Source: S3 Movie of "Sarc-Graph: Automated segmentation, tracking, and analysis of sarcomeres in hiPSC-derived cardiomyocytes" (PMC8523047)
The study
The authors present software that finds and follows z-discs and sarcomeres (the contractile units between neighbouring z-discs) in fluorescence movies of beating human iPSC-derived cardiomyocytes, and computes the average deformation.

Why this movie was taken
It is experimental example E3, one of five used to demonstrate the software. A single cell sits on a fibronectin-coated micropatterned island (2000 µm²) on soft polyacrylamide hydrogel (7.9 kPa), electrically paced at 1 Hz. Z-discs are labelled with fluorescent actinin-2 (GFP or mApple, not specified), shown in grey. Left: the cell with tracked sarcomeres overlaid, coloured by contraction level (red highest, blue relaxed), and a circle-and-ellipse schematic of the average deformation gradient. Top right: average principal stretches λ1 (the smaller, black) and λ2 (grey); 1 means no change from the reference frame. Bottom right: normalized sarcomere length, individual traces pale, mean black. Full curves are always drawn; red dots mark the current frame. 150 frames, acquired at 30 per second, about 5 s. No scale bar.

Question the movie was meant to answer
How do the cell and its sarcomeres deform over time, by how much and in which directions?

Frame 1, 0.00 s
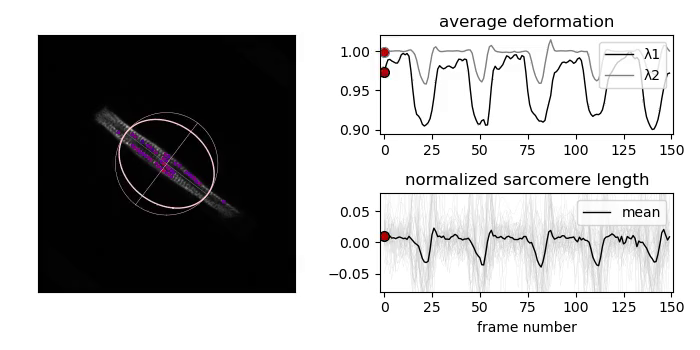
This is a single hiPSC-derived cardiomyocyte whose fibronectin island holds it in a long, narrow shape, favouring alignment of its myofibrils. Labelled actinin-2 marks the z-discs, where actin filaments of neighbouring sarcomeres are anchored, and appears as fine striations across the cell, in bands along both flanks. In cardiomyocytes generally, each pacing pulse triggers an action potential; calcium enters and releases more from the sarcoplasmic reticulum, troponin frees actin, and myosin draws z-discs together until calcium is pumped away. Here contraction must also work against adhesions and the 7.9 kPa gel. The movie asks how much that deforms the cell along and across its fibres.

The cell is now between beats. Mean sarcomere length sits at its resting plateau, about 1% above its normalized baseline, and tracked sarcomeres mostly show intermediate contraction levels, with some variation between them. λ2 is about 1.00 but λ1 about 0.97, and the ellipse is narrowed across the cell, not along it. This may be a small residual narrowing or tracking error.

The plotted curves dip five times, about 30 frames apart, matching 1 Hz pacing. Mean sarcomere shortening resembles the roughly 4% dips in λ2, so the deeper λ1 dips, near 10%, may reflect myofibrils drawing together sideways.

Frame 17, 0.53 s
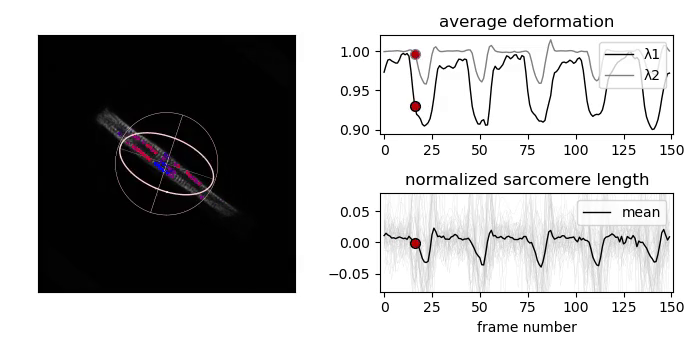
The cell has begun its first beat of the movie and is shortening fast, but its sarcomeres are not pulling evenly. It stays quiet until about 0.43 s, with λ1 recovering to about 0.99, so the initial narrowing was temporary, perhaps the tail of an earlier relaxation. Within the next 0.1 s the two ends of the cell draw together by nearly 3%. Tracked sarcomeres on both sides reach high contraction levels while a cluster near the middle reads as relaxed or lengthened, so their mean falls only about 1%. Untracked sarcomeres must therefore supply much of this early shortening. Serially linked sarcomeres share tension, so stronger or earlier-activated ones probably stretch weaker neighbours; calcium is not imaged, so the cause remains open.

λ1 has already dropped to about 0.93 while λ2 remains near 1.00. The strongest compression is mainly across the cell but tilted from its perpendicular, suggesting that the myofibril bands converge and perhaps shear as tension rises. The narrow spread of tracked sarcomeres makes this sideways estimate less certain.

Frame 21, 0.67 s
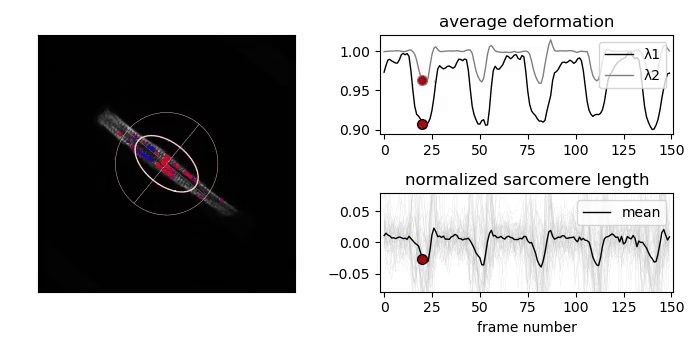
The cell is near full shortening, and the work has passed from one group of tracked sarcomeres to another. The mid-cell cluster that was being stretched becomes highly contracted by 0.67 s, while much of the early-contracting group toward one end passes through intermediate levels and is now relaxed or lengthened. Sarcomeres toward the other end stay contracted. The middle sarcomeres were therefore probably late rather than permanently weak; as their force rises, they likely re-extend the early group, though early relaxation there could also contribute.

This handover brings the tracked region into the shortening: mean length falls to nearly 3% below baseline and λ2 to about 0.96, mostly after 0.57 s. The cell's ends, now about 3% closer than at rest, had drawn almost this far by 0.57 s. The late middle therefore adds little to overall shortening; it probably takes up length that untracked regions give back. λ1, already low, slows toward 0.91. The ellipse swings into line with the cell, so the tilt was transient. λ2 now reads shortening along the fibres, λ1 narrowing across them. Shrinkage in both directions suggests that the contractile region thickens out of plane, which this view cannot show.

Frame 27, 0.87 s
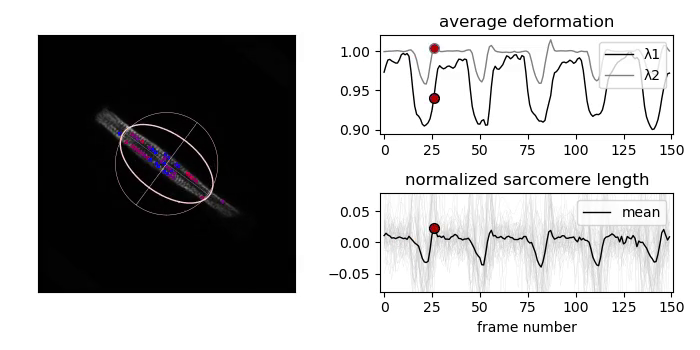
The cell passes peak shortening and relaxes quickly, with its sarcomeres again out of step. Mean length bottoms about 3% below baseline at 0.70–0.73 s (λ2 about 0.96), then most of the lengthening comes between 0.77 and 0.83 s, probably as calcium falls, cross-bridges detach, and gel and titin recoil.

The early group, re-extended at 0.67 s, is shortening again by 0.70–0.73 s while the mid-cell cluster is still fully contracted, and peaks around 0.77–0.80 s. The cluster goes from highly contracted to lengthened between 0.77 and 0.83 s. That favours forced stretch over early relaxation at 0.67 s: the early sarcomeres probably kept some force and shortened once mid-cell force began to fall, then helped pull the yielding middle longer.

The tracked region recovers before the whole cell. At 0.87 s its mean overshoots to about +2% and λ2 is back at 1.00, yet the cell's ends are still about 1% inside their resting positions, so parts beyond the tracked sarcomeres are probably still short and stretching it. Width is late as well, with λ1 only 0.94. The ellipse tilts again during the handover and realigns by 0.87 s, consistent with transient shear between myofibril bands.

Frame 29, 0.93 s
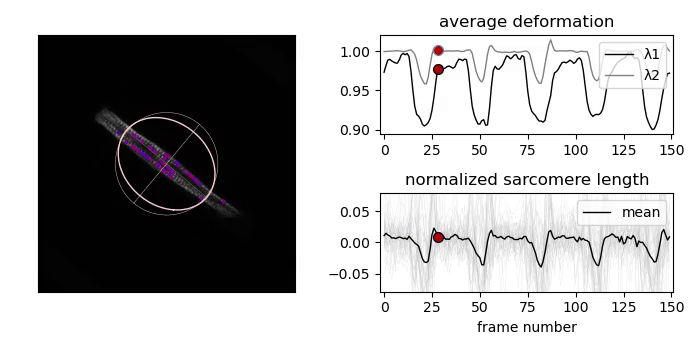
The cell is finishing its relaxation as its sarcomeres stop pulling on one another and even out. By 0.93 s the overstretched mid-cell sarcomeres have shortened back, while the groups still contracted on either side have lengthened, leaving nearly all at intermediate levels. Mean length accordingly falls from about +2% to its +1% resting plateau. This shortening is probably not new contraction: as the last cross-bridges in the flanking groups detach, the tug on the middle disappears and stretched sarcomeres recoil, probably through titin. That supports the tug as a contributor to the overshoot. λ2 stays near 1.00 throughout, so sarcomeres mainly exchange length within a region already back at its resting length.

Width is now catching up quickly, with λ1 rising from 0.94 to nearly 0.98, as the myofibril bands presumably spread apart. The remaining narrowing of about 2% resembles that at 0.00 s, supporting the idea that the movie opened on the tail of an earlier relaxation.

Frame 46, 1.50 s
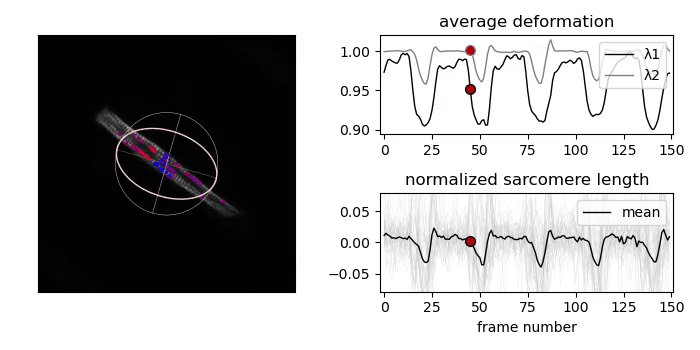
The cell rests through diastole, then starts its second beat with the same uneven pull as the first. Until about 1.40 s, most tracked sarcomeres sit at intermediate levels and their mean length stays about 0.5–1% above baseline. The last few are evening out, so little active tension seems to remain. λ1 holds near 0.98, then edges up to 0.99 by 1.30 s: the final 1% of width may return slowly, though so small a change could be tracking error.

By 1.50 s, sarcomeres toward one end are highly contracted and those toward the other moderately so, while the mid-cell cluster is again lengthened. Recurrence one pacing period later argues against chance and for a built-in difference, such as weaker or later-activating mid-cell myofibrils; the movie cannot separate these. Because the stretch nearly cancels the shortening, the tracked mean has fallen only to about baseline and λ2 stays at 1.00. The cell's ends have nevertheless moved about 1% closer, so untracked sarcomeres are already shortening it. λ1 is 0.95 and the ellipse is tilted off the cell axis: narrowing starts with the cell's shortening, ahead of the tracked region's.

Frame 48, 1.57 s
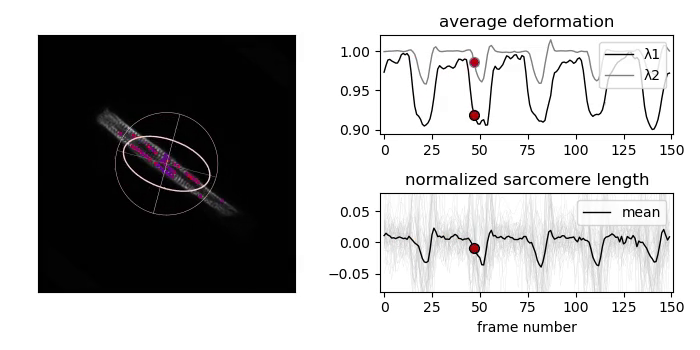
The cell is already well shortened, and its mid-cell sarcomeres now begin to resist the stretch and join in. At 1.53 s the group toward one end is still highly contracted and the mid-cell cluster still mostly long. By 1.57 s the cluster has shortened back to intermediate levels, the early group has eased slightly, and sarcomeres toward the other end have contracted further. Mid-cell force is probably catching up, so the flanks can no longer shorten at its expense. So far the cluster has mainly lost its stretch, without yet contracting strongly. The same handover brought the tracked region into the first beat's shortening, which favours mid-cell sarcomeres that develop force late over permanently weak ones.

Mean length falls to about 1% below baseline, and λ2 drops mostly in the last step, to about 0.985. The cell's ends are by then about 2.5% closer than at rest, more than the tracked sarcomeres account for, so untracked ones must be shorter still. λ1 slows as it reaches 0.92; narrowing thus keeps pace with the whole cell rather than with the tracked region. The ellipse remains tilted, suggesting that shear persists while activation is uneven.

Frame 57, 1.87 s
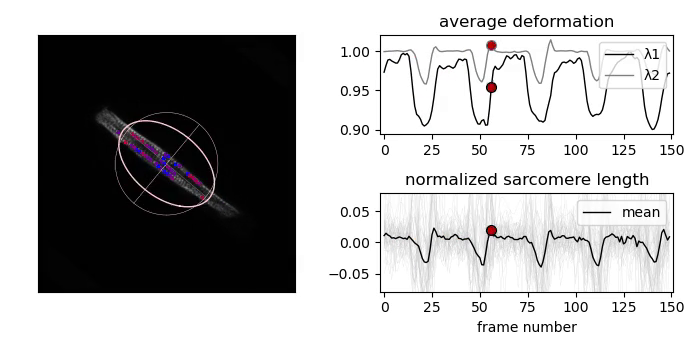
The cell completes its second contraction and relaxes, passing the shortening from group to group as before. By 1.67 s the mid-cell sarcomeres are highly contracted and much of the early group is lengthened, probably stretched by them. The early group then shortens back to intermediate levels by 1.73 s, while the middle is still strongly contracted. The two overlap as mean length bottoms about 3.5% below baseline, so the early group again recovers before the middle visibly lengthens.

The middle gives way between 1.77 and 1.80 s, becoming lengthened while the early group peaks; the latter has eased by 1.87 s. Mean length overshoots to +2% and λ2 to about 1.01, so the tracked region itself is slightly stretched. The cell's ends are then still about 0.6% inside their resting positions, which supports parts nearer the ends remaining short and pulling on it.

λ1 stays near 0.91 until 1.80 s, when λ2 is already almost 1.00, then reaches 0.95. Width again lags the tracked length, and the ellipse realigns with the cell as shear presumably subsides.

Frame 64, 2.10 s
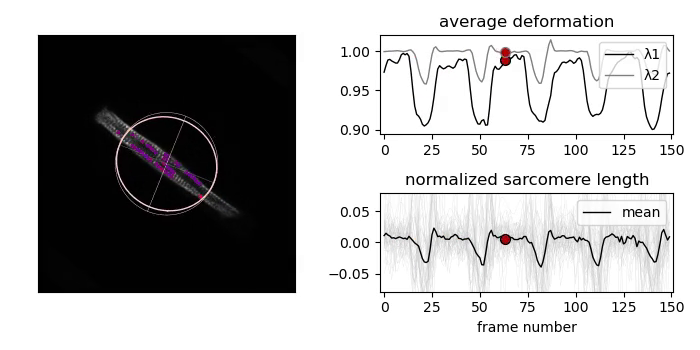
The cell completes its second relaxation and enters diastole, with the internal tug of war ending almost at once. Within 0.03 s most of the lengthened mid-cell sarcomeres return to intermediate levels while some on both flanks are still contracted; by 1.93 s these too have lengthened. Mean length drops from +2% to about +1% and λ2 from about 1.01 to 1.00. The same sequence ended the first beat, which fits passive recoil of the middle, probably through titin, as flank cross-bridges detach.

Width recovers in two phases. λ1 rises from 0.95 to 0.98 by 1.93 s, stalls, then creeps to about 0.99 by 2.10 s while mean length barely changes. A late gain after the first beat makes slow sideways recovery more plausible than tracking error alone; viscous drag or lingering cross-bridges could cause it. The ellipse's axes turn away from the cell axis, but with both stretches this near 1 their direction is poorly defined, so this is weak evidence of new shear.

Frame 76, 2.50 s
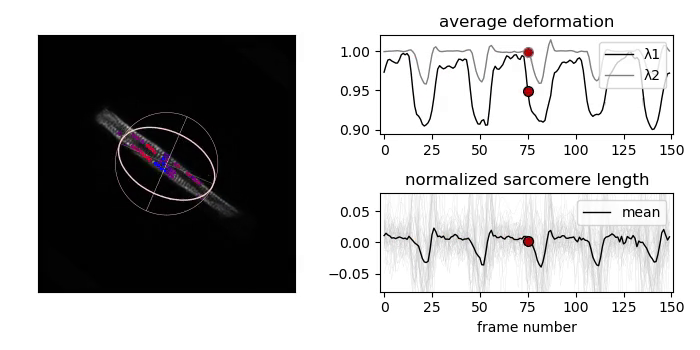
The cell rests for about a third of a second, then starts its third beat with the same uneven pull. Until 2.43 s nearly all tracked sarcomeres stay at intermediate levels, mean length holds about 0.5–1% above baseline and λ2 stays at 1.00. λ1 gains a little more by 2.17 s, then hovers near 0.99, so the slow sideways recovery is essentially finished. The ellipse's axes swing between frames in this quiet cell, confirming that their direction at rest says little about shear.

By 2.50 s the early group is highly contracted right beside the lengthened mid-cell cluster, while sarcomeres toward the other end contract moderately. The contracted patch spans both myofibril bands, so timing or strength probably differs by region, with sideways links between z-discs perhaps coordinating neighbours. Mean length has barely fallen and λ2 is still 1.00, yet λ1 is 0.95 and the ellipse is tilted. The cell's ends have drawn in by just under 1%. One pacing period after 1.50 s, the match is close: among tracked sarcomeres early force mainly redistributes length, while untracked ones begin to shorten the cell.

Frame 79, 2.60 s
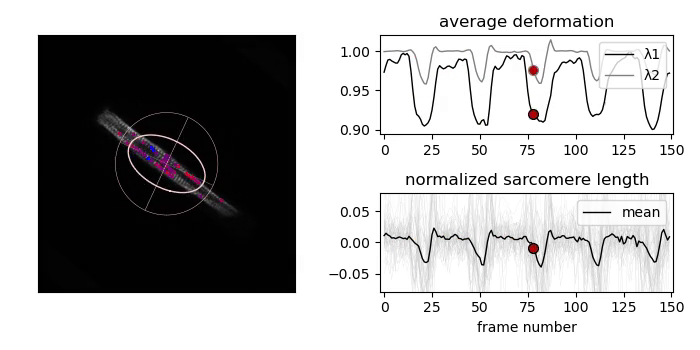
The cell's mid-cell sarcomeres catch up in force for the third time and bring the tracked region into a shortening the rest of the cell has begun. The cluster is still lengthened at 2.54 s, but by 2.60 s it is intermediate to contracted, while sarcomeres toward the other end stay strongly contracted. The early group yields only in part: the sarcomeres nearest the middle, among the most contracted at 2.50 s, lengthen first in one myofibril band and then, by 2.60 s, at roughly the same level in both, while those farther out remain contracted. The rising mid-cell pull is probably stretching its neighbours, although early local relaxation there remains possible.

Mean length falls to about 1% below baseline, nearly 2% below its resting plateau, and λ2 drops from 1.00 to about 0.975, mostly after 2.54 s. The cell's ends go from about 1.5% closer at 2.54 s to nearly 3% at 2.60 s, ahead of the tracked sarcomeres, so untracked ones are again shorter. λ1 slows near 0.92, having fallen with the whole cell. The ellipse's tilt is greatest around 2.54–2.57 s, then starts to lessen, consistent with shear easing as force evens out.

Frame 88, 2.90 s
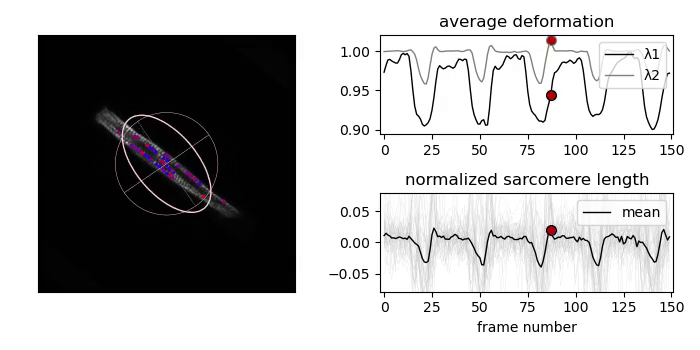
The cell completes its third contraction and relaxes, with peak force again handed from the mid-cell cluster to the early group. By 2.67 s the middle is highly contracted and much of the early group lengthened. At 2.74 s the early sarcomeres nearest the middle are already shortening while the middle still holds, so the two overlap again as mean length bottoms near 4% below baseline (λ2 about 0.96). By 2.80 s the early group peaks and the middle has eased, and by 2.87 s the middle is lengthened.

Lengthening now extends into nearby parts of both flanks, while a few sarcomeres toward one end stay contracted. Mean length reaches +2% and λ2 about 1.014, its highest yet, just as the cell's ends regain their resting positions. The extra length in the tracked region must therefore be matched by shorter parts elsewhere, probably late-active outer sarcomeres. Instead of simply realigning, the ellipse swings past the cell axis, suggesting that the tracked bands briefly shear the opposite way; the two flanks do not measurably slide at the cell's ends, so any shear is local. λ2 is therefore partly diagonal stretch. Width lags, with λ1 only 0.94.

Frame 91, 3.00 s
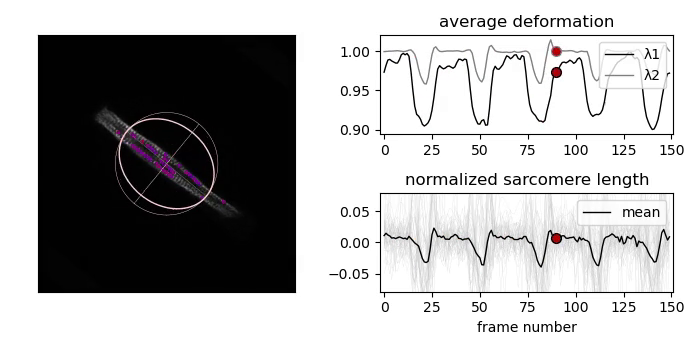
The cell finishes its third relaxation as its internal tug of war and the reverse shear both disappear within about 0.07 s. Most lengthened mid-cell sarcomeres return to intermediate levels by 2.94 s, probably recoiling through titin, and mean length falls from +2% to about +1%. A few sarcomeres toward one end are still contracted then, with lengthened neighbours nearby. The outermost of these eases by 2.97 s and the last few by 3.00 s.

λ2 falls from 1.014 to about 1.006 while the ellipse is still tilted, then reaches 1.00 by 2.97 s as the ellipse swings nearly into line with the cell. That fits two overlapping contributions to the overshoot: stretched sarcomeres, and diagonal stretch that vanishes as late-active outer sarcomeres let go and the myofibril bands slide back. Few outer sarcomeres are tracked, so the link is tentative.

λ1 rises from 0.94 to 0.97, then almost stops, so fast sideways recovery again ends with about 3% narrowing left.

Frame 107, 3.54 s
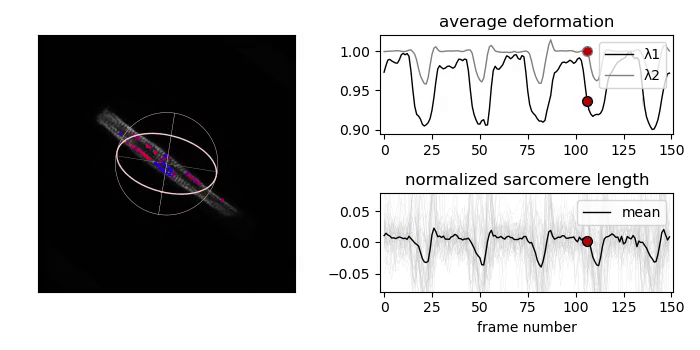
The cell finishes its third recovery, rests through diastole and then fires its fourth beat with the same uneven pull. Width regains most of its remaining loss quickly, with λ1 going from 0.97 to 0.985 by 3.10 s, then only creeps to about 0.99. The near-stop I noted at 3.00 s was therefore a brief pause. Nearly all sarcomeres stay at intermediate levels until 3.44 s. A few isolated ones flip between contracted and lengthened, more likely tracking error than twitches, since their neighbours do not follow.

By 3.54 s the early group is highly contracted in both myofibril bands, the mid-cell cluster is lengthened and sarcomeres toward the other end contract moderately. Mean length remains near baseline and λ2 at 1.00, so early force mostly trades length between tracked regions, yet the cell's ends are already more than 2% closer together through shortening of untracked sarcomeres. λ1 is 0.94 and the ellipse strongly tilted, close to the first beat at the same pacing phase. Four repeats favour a stable regional difference in activation or strength, and the reverse tilt of the last relaxation left no obvious trace.

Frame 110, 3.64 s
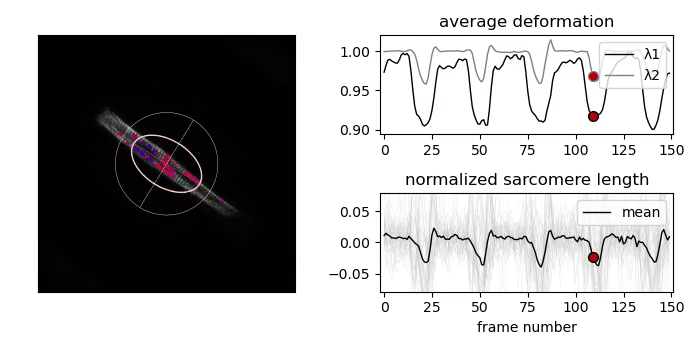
The cell hands contraction from the early group to the middle for the fourth time, and the tracked region joins a shortening already under way. By 3.57 s the mid-cell cluster has only lost its stretch, while the early group is already easing in one myofibril band. This is mostly an exchange of length, so mean length barely moves. By 3.60 s the early group is yielding in both bands, and by 3.64 s it is largely lengthened beside a highly contracted middle, probably stretched by it. Sarcomeres toward the other end stay contracted throughout. Beyond the early group, an outermost sarcomere goes from lengthened to contracted, following the middle rather than its early neighbours, though so few are tracked there.

Mean length falls to about 2.5% below baseline and λ2 from 1.00 to about 0.97, while the cell's ends move in only from about 2.3% to 2.8% and λ1 slips only from 0.94 to 0.92. Narrowing and whole-cell shortening thus both precede the tracked region's. The ellipse stays tilted until 3.57 s, then swings almost into line with the cell as the middle contracts. That timing supports a tilt arising from uneven force within the tracked region.

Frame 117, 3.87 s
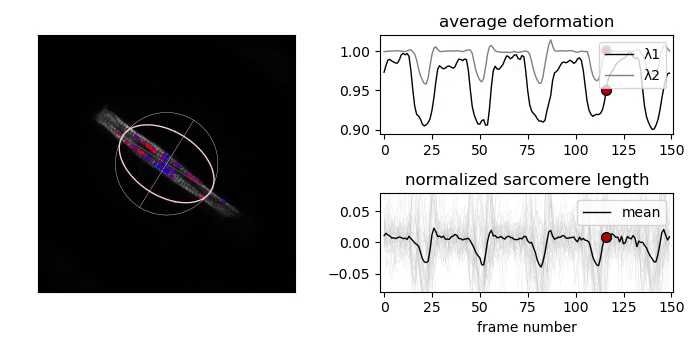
The cell passes its fourth peak and relaxes, handing contraction from the middle back to the early group. By 3.67 s most early sarcomeres have already shortened back from their stretch, while the middle reaches its strongest contraction around 3.70–3.74 s. Mean length bottoms near 4% below baseline (λ2 about 0.96). By 3.80 s the early group peaks and the middle yields, becoming lengthened first in one myofibril band and then, by 3.84 s, in both. The ellipse tilts during this staggered release and nearly realigns by 3.87 s, fitting brief shear between bands.

The middle is clearly stretched again, yet mean length reaches only about +1% and λ2 about 1.00. Flank shortening and mid-cell lengthening probably balance here, so the internal tug alone does not explain the +2% overshoots of earlier beats.

λ1 holds near 0.92, shallower than before despite similar shortening, so narrowing is not tightly tied to length. It again recovers later, reaching 0.95 by 3.87 s.

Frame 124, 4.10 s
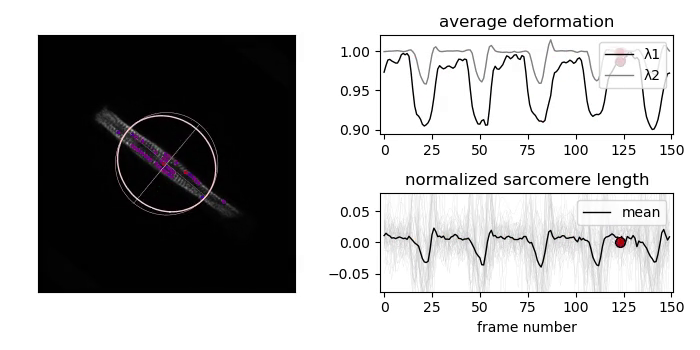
The cell finishes its fourth relaxation without a visible overshoot, as its internal tug of war fades evenly. The early group eases and the lengthened mid-cell cluster shortens together, partly by 3.90 s and almost fully by 3.94 s, while mean length stays near +1% and λ2 near 1.00. This balanced exchange fits detaching flank cross-bridges letting the middle recoil, probably through titin. One outermost sarcomere beyond the early group remains contracted until about 4.00 s and eases by 4.07 s, while one near the other end is lengthened around 3.97–4.04 s, so the outer regions do not share one late activity.

Width recovers in a single slowing curve, λ1 rising from 0.95 to 0.97 by 3.94 s and 0.99 by 4.10 s. The stall seen after earlier beats is therefore not a fixed phase of recovery; gradual slowing suits viscous drag or a dwindling number of cross-bridges.

At 4.10 s mean length dips to baseline, but only scattered sarcomeres read as contracted, λ2 does not fall and the cell's ends stay at rest, so this is probably tracking noise rather than a new beat.

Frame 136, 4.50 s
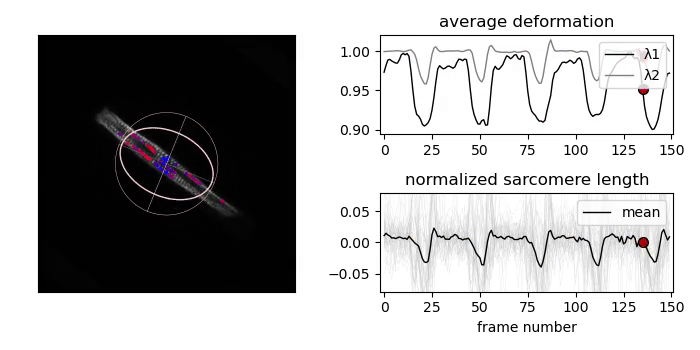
The cell completes its fourth recovery, rests through diastole and fires its fifth beat on schedule. Nearly all sarcomeres stay at intermediate levels through 4.44 s. Mean length flickers: it is back at +1% by 4.14 s, dips again at 4.17–4.20 s and briefly at 4.40 s. λ2 shows no matching shortening, contraction does not spread and the cell's ends stay put at 4.17–4.20 s, supporting tracking noise. λ1 reaches nearly 1.00 around 4.24–4.30 s, then reads 0.99 again in the resting cell. Changes of 1% are thus within measurement scatter, weakening my earlier claims that the last bit of width creeps back slowly; the slower return from 0.97 still stands.

Between 4.44 and 4.50 s the early group contracts strongly in both myofibril bands and the mid-cell cluster lengthens, while sarcomeres toward the other end contract, including an outermost one. Not all outer sarcomeres therefore act late. Mean length is near baseline and λ2 near 1.00, but the cell's ends have begun to draw in, λ1 is 0.95 and the ellipse tilted. Five similar starts point to a stable regional difference in force or timing, whose molecular cause remains unseen.

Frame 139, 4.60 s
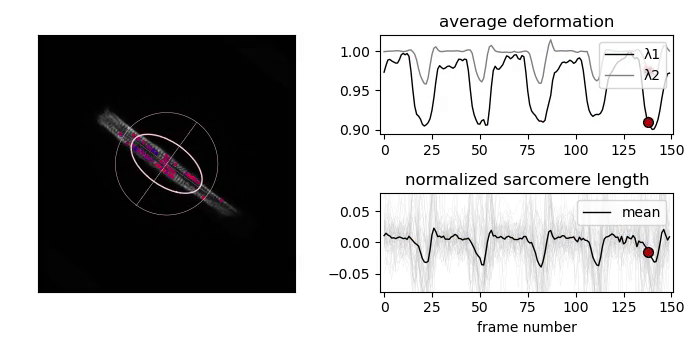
The cell hands contraction to its mid-cell sarcomeres for the fifth time, and the tracked region catches up with the whole cell's shortening. The middle remains lengthened at 4.54 s while the early group holds its contraction. By 4.57 s the middle has lost its stretch and the early group is easing, mainly in one myofibril band. By 4.60 s the middle is strongly contracted and that band's early sarcomeres are lengthened, while the other band's are mostly intermediate. Rising mid-cell force is probably stretching them; the bands again yield unequally. Sarcomeres toward the other end stay contracted.

λ1 falls from 0.95 to 0.91, slowing, while λ2 reaches about 0.975. The ellipse swings into line mostly after 4.54 s, as force evens out, again linking its tilt to uneven pull.

Mean length is about 1.5% below baseline and over 2% below its resting plateau, close to λ2's drop. The cell's ends had closed by nearly 3% at 4.54 s and hold there, so the late middle again adds little to overall shortening; untracked sarcomeres probably re-extend as it contracts.

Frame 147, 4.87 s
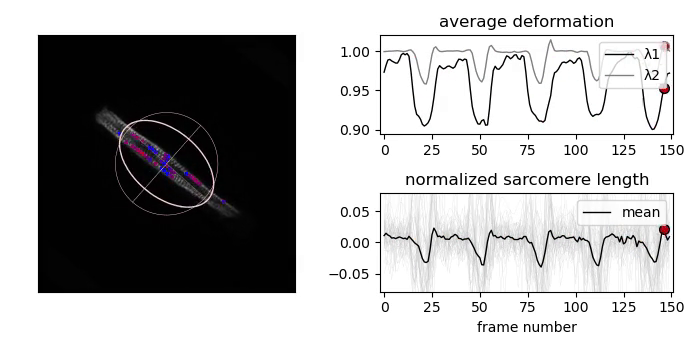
The cell passes its fifth peak and relaxes as contraction moves from its middle back to the flanks. The mid-cell cluster is most contracted around 4.64–4.70 s. By then the early group, lengthened at 4.64 s, is already shortening back, while sarcomeres toward the other end ease, so strong mid-cell pull probably makes both flanks yield. Between 4.77 and 4.84 s the middle gives way and lengthens, and both flanks contract again.

Mean length bottoms near 3% below baseline (λ2 about 0.97), yet λ1 reaches 0.90, its lowest, further separating narrowing from shortening. The ellipse tilts modestly near the peak and realigns by 4.84 s, so shear need not vanish as net shortening develops.

Mean length then overshoots to +2% and λ2 to nearly 1.01, although the outermost tracked sarcomeres at both ends have lengthened. The cell's ends are still about 0.6% inside their resting positions, so some untracked sarcomeres must remain short and probably stretch the tracked region; the outermost tracked ones are not responsible. Width lags again, with λ1 at 0.95.

